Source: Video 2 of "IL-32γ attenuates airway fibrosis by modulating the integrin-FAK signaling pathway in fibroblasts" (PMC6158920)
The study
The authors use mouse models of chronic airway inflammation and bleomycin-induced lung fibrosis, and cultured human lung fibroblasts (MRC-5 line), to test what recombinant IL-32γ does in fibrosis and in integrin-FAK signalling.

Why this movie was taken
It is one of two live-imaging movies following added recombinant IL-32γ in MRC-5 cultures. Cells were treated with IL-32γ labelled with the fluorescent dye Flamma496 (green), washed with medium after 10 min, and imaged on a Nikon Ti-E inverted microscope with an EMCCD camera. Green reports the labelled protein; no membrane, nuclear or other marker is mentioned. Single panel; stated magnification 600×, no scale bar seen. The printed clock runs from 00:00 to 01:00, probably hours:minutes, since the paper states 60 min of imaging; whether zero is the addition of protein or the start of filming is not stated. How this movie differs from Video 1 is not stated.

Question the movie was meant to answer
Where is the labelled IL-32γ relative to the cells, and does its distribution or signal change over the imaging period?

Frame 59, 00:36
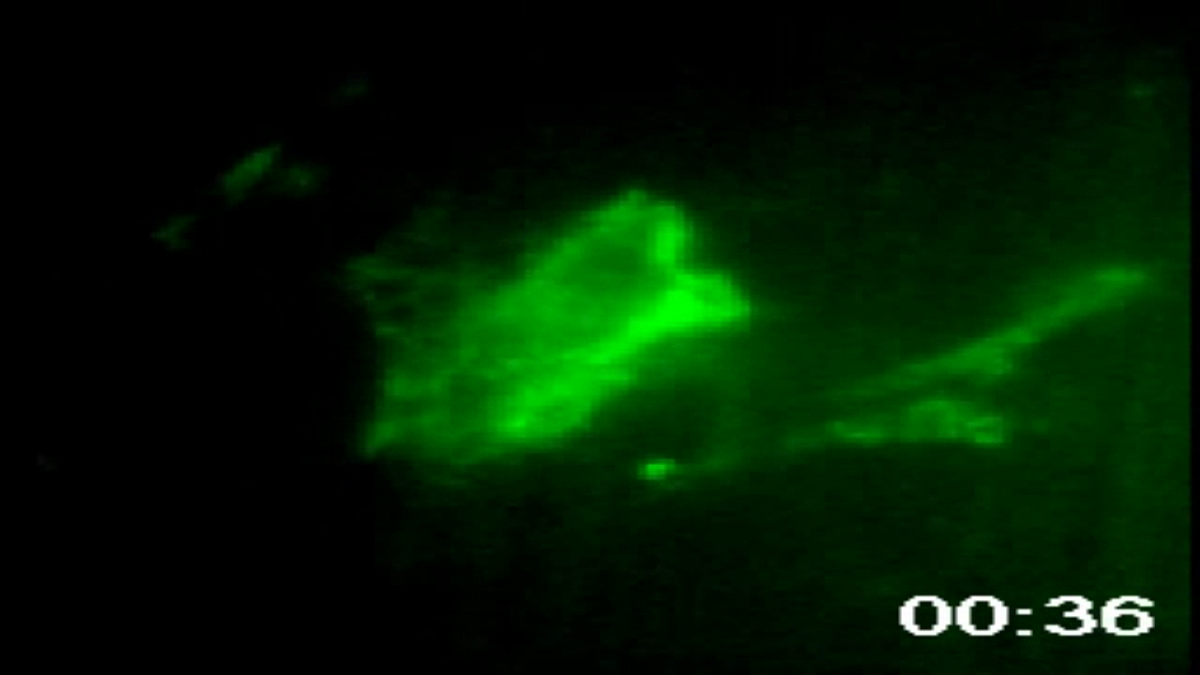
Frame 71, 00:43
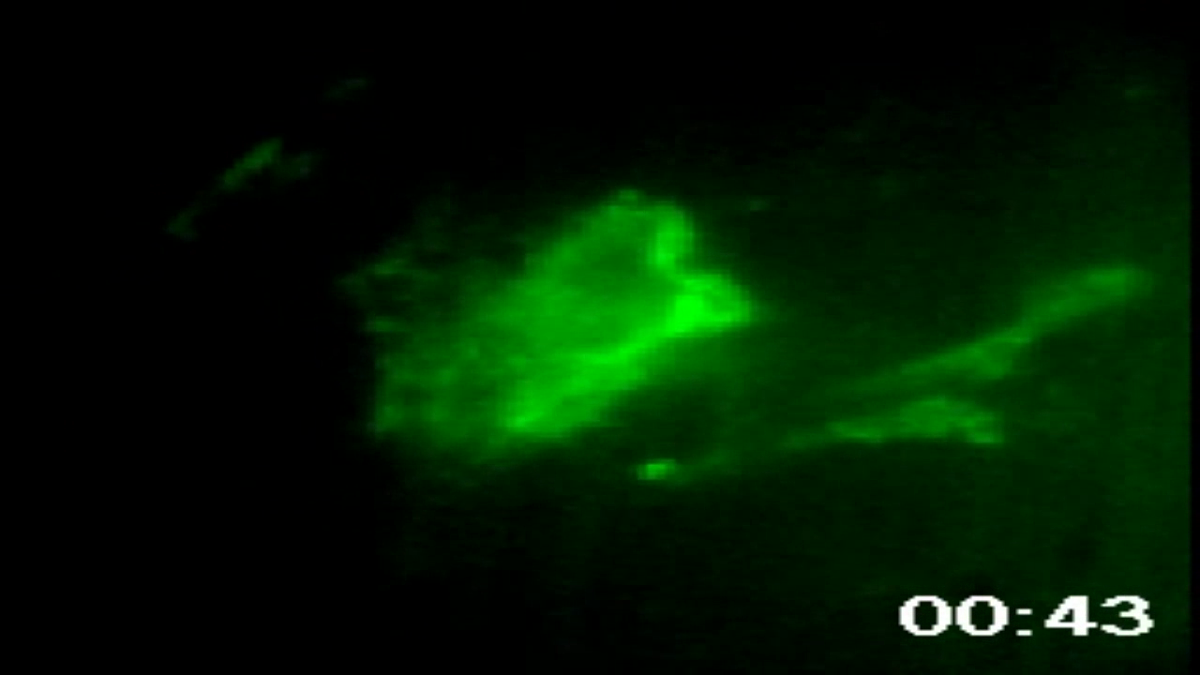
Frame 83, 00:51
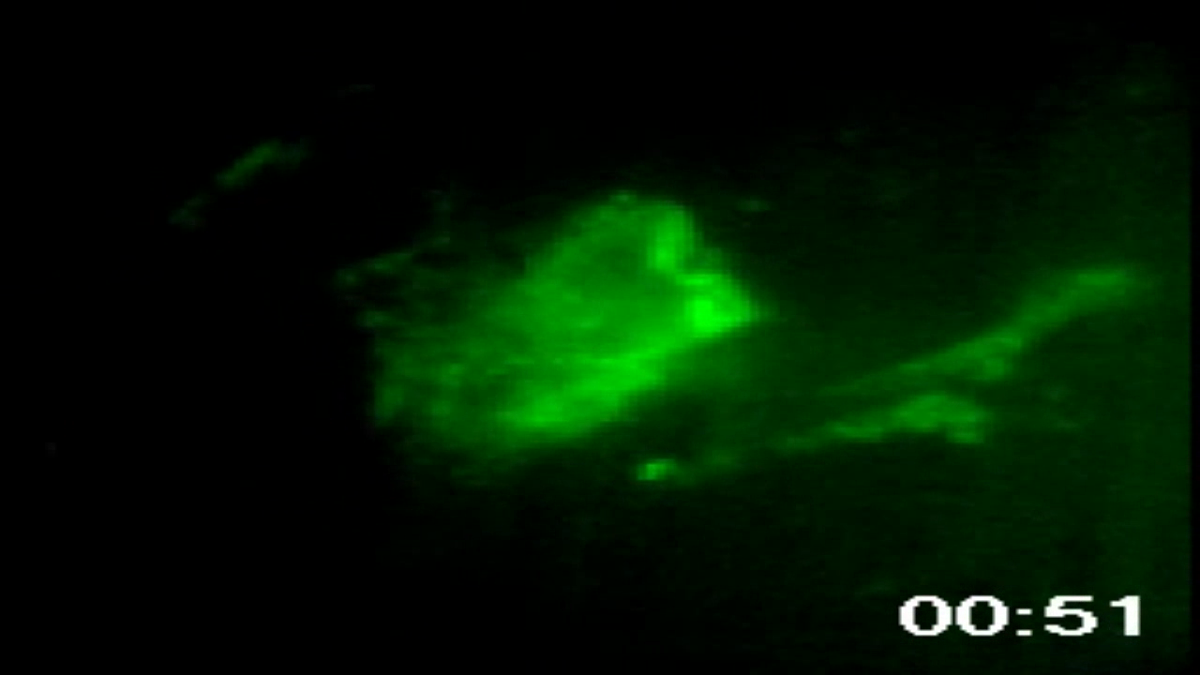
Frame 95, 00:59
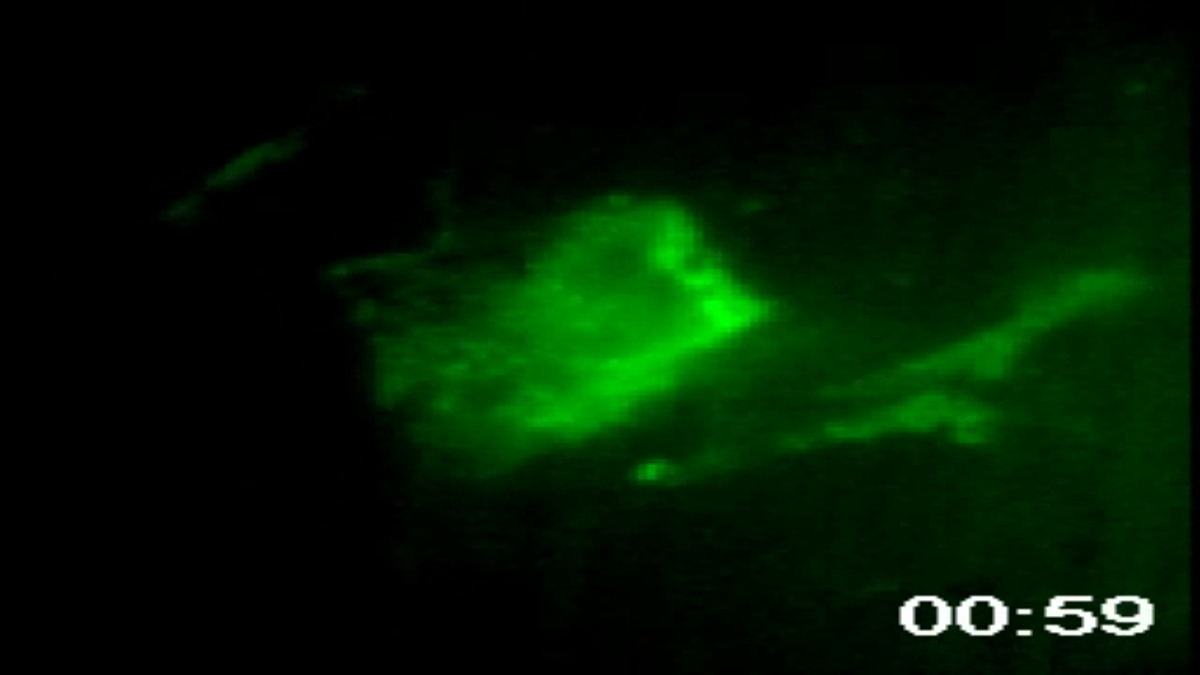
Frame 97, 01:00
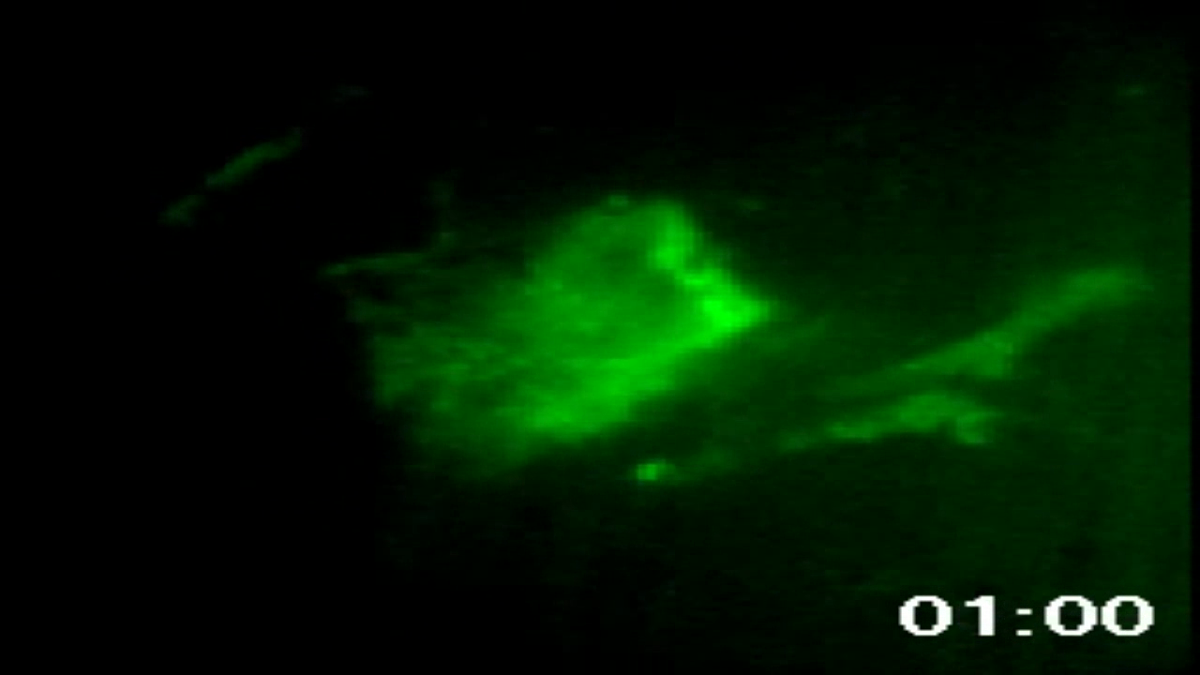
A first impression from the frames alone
A dimmer strip appears outside the old bright edge, while the bright edge and beads persist inside the new outline. Seen: from about frames 72-80 weaker signal extends outside the short bright edge and into the notch. The former edge remains as a bright internal segment, and a row of bright beads joins it to the corner. If this strip is new lamella, the strong signal does not simply move out with the leading edge. Inference: the protein may be held on older membrane, folds or adhesion-linked structures, and newly extended membrane may be label-poor because unbound ligand was washed away. That would argue for slow lateral exchange, and it qualifies the notes' reading that label merely follows the cell edge. Thin lamella would also look dim by geometry alone.

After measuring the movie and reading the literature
Dim flap fills notch beside bright cell edge
In one fibroblast coated with a fluorescent signalling protein, a notch fills in late in the movie with a flap that is dimmer than the old edge, which stays visible inside it; the movie cannot tell whether the flap has less protein or is simply thinner, and thinness is enough to explain it.

The tests that would decide this finding, a membrane dye, FRAP or a second-colour ligand, cannot be run on this file. What follows rests on one flap in one cell.

Late in the movie the main fibroblast fills the concave notch between its upper end and right-hand corner. The first reader saw a dimmer strip outside the old bright edge and wondered whether IL-32γ stays on old membrane while new membrane is label-poor.

The strip is real, but narrower than described. Across the notch the signal rises from 0.45 to 0.96 of a dark interior patch between frames 67-72 and 76-80, and a shoulder forms. Beside the upper part of the same edge nothing appears at the same times, which argues against a general glare change. The onset, frames 73-76, may be sharpened by compression. The former edge remains as a ridge about twice interior brightness, moving about 3 pixels while the tip advances about 17.

The dimness does not require label-poor membrane. The flap is dim against an unusually bright ridge, and a thin sheet beside a thicker or folded margin would look like this. The same cell's tip advances brightly, and the tracked bead and corner maximum travel outward, so the label is not simply fixed to the substrate. The paper's own pull-down found no binding to integrin β3.

Several measurements limit this reading. The reference patch is among the dimmer parts of the cell. Depending on how glow is removed, the flap holds about 0.5 or about 0.9 of interior signal. The lower value matches the left lamella at the start (0.50) but is below its later level of 0.67-0.83. A fixed box in the strip rises from 1.05 to 1.22 of interior, perhaps because the bright corner approaches, perhaps by slow filling. My earlier use of Video 1 is withdrawn: its internal pattern moves with its front, so it shows no identifiable new membrane. A modest label deficit therefore remains possible, at about one in ten.

That the ridge is a fold or thickness step is untested. The paper reports only that the protein lies outside the cells after 60 minutes. Fig. 6 shows this cell with the notch filled at 55 minutes, unmeasured; Figs 7, 8, S1 and S4 do not bear on it. The nearest opened work shows neutrophil wrinkles flattening to supply extending pseudopodia. What is left is one undescribed example of ordinary edge behaviour.

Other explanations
1. New membrane is label-poor with slow exchange (about 12%). For: flap half as bright as the ridge; ridge moves about 3 px; lower-bound flap level (0.5) is below the late left lamella (0.67-0.83); small late rise in a fixed strip box. Against: flap equals the dark interior patch at once; most of the late rise coincides with the corner moving in. Untested: thickness, FRAP.
2. IL-32γ held on substrate-fixed adhesions (about 4%). For: ridge nearly still; IL-32θA94V binds αVβ3/αVβ6. Against: 1 of 1 tracked bead and the corner maximum move over the substrate; in the paper's own pull-down integrin β3 did not bind IL-32γ. Untested: adhesion marker.
3. Codec or glare artefact (about 4%). For: compact-patch onset, glow is large. Against: shoulder persists over 20 frames, absent beside the upper edge at the same times, and Fig. 6 at 55 min shows the notch filled.

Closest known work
PMC5575107 (opened by passages), nearest: neutrophil surface wrinkles measured by DiI FRAP flatten locally to supply membrane for pseudopodia. Same: surface topography and membrane supply during extension. Differs: cell, probe, method; no persistent old edge. 
PMC6158920 (opened): source; surface localisation only. 
PMC5636814 (opened by passages): membrane flow and turnover in Dictyostelium, discusses fibroblast folding and exocytosis at the front. 
PMC10203490 (opened by passages): IL-32θA94V binds αVβ3/αVβ6, not blocked by cyclo-RGD; no live localisation in passages read. 
PMC3914813, PMC11507850 (search abstracts only): transient lamellipodia, ruffles. 
Left as new: one undescribed example of an old margin staying bright inside a spreading edge under labelled IL-32γ; no new mechanism.

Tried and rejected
Video 1's advancing end (0.91 of interior) was used in my first draft against label-poor membrane; withdrawn, because its interior pattern moves about as far as the front (summed over intervals about 77 px against 72 px; debris also shifts 23 px). Match to the left lamella: kept only as weak, since it holds at f1-2 and not later. Lower sheet of the main cell: rises gradually 0.25 (f20-30), 0.69, 0.93, 1.03 of interior, ambiguous between spreading, glow and filling, so not counted as a second flap. Codec artefact and drift: not the whole cause. Searches for label-poor new lamella and membrane flow gave no direct match.

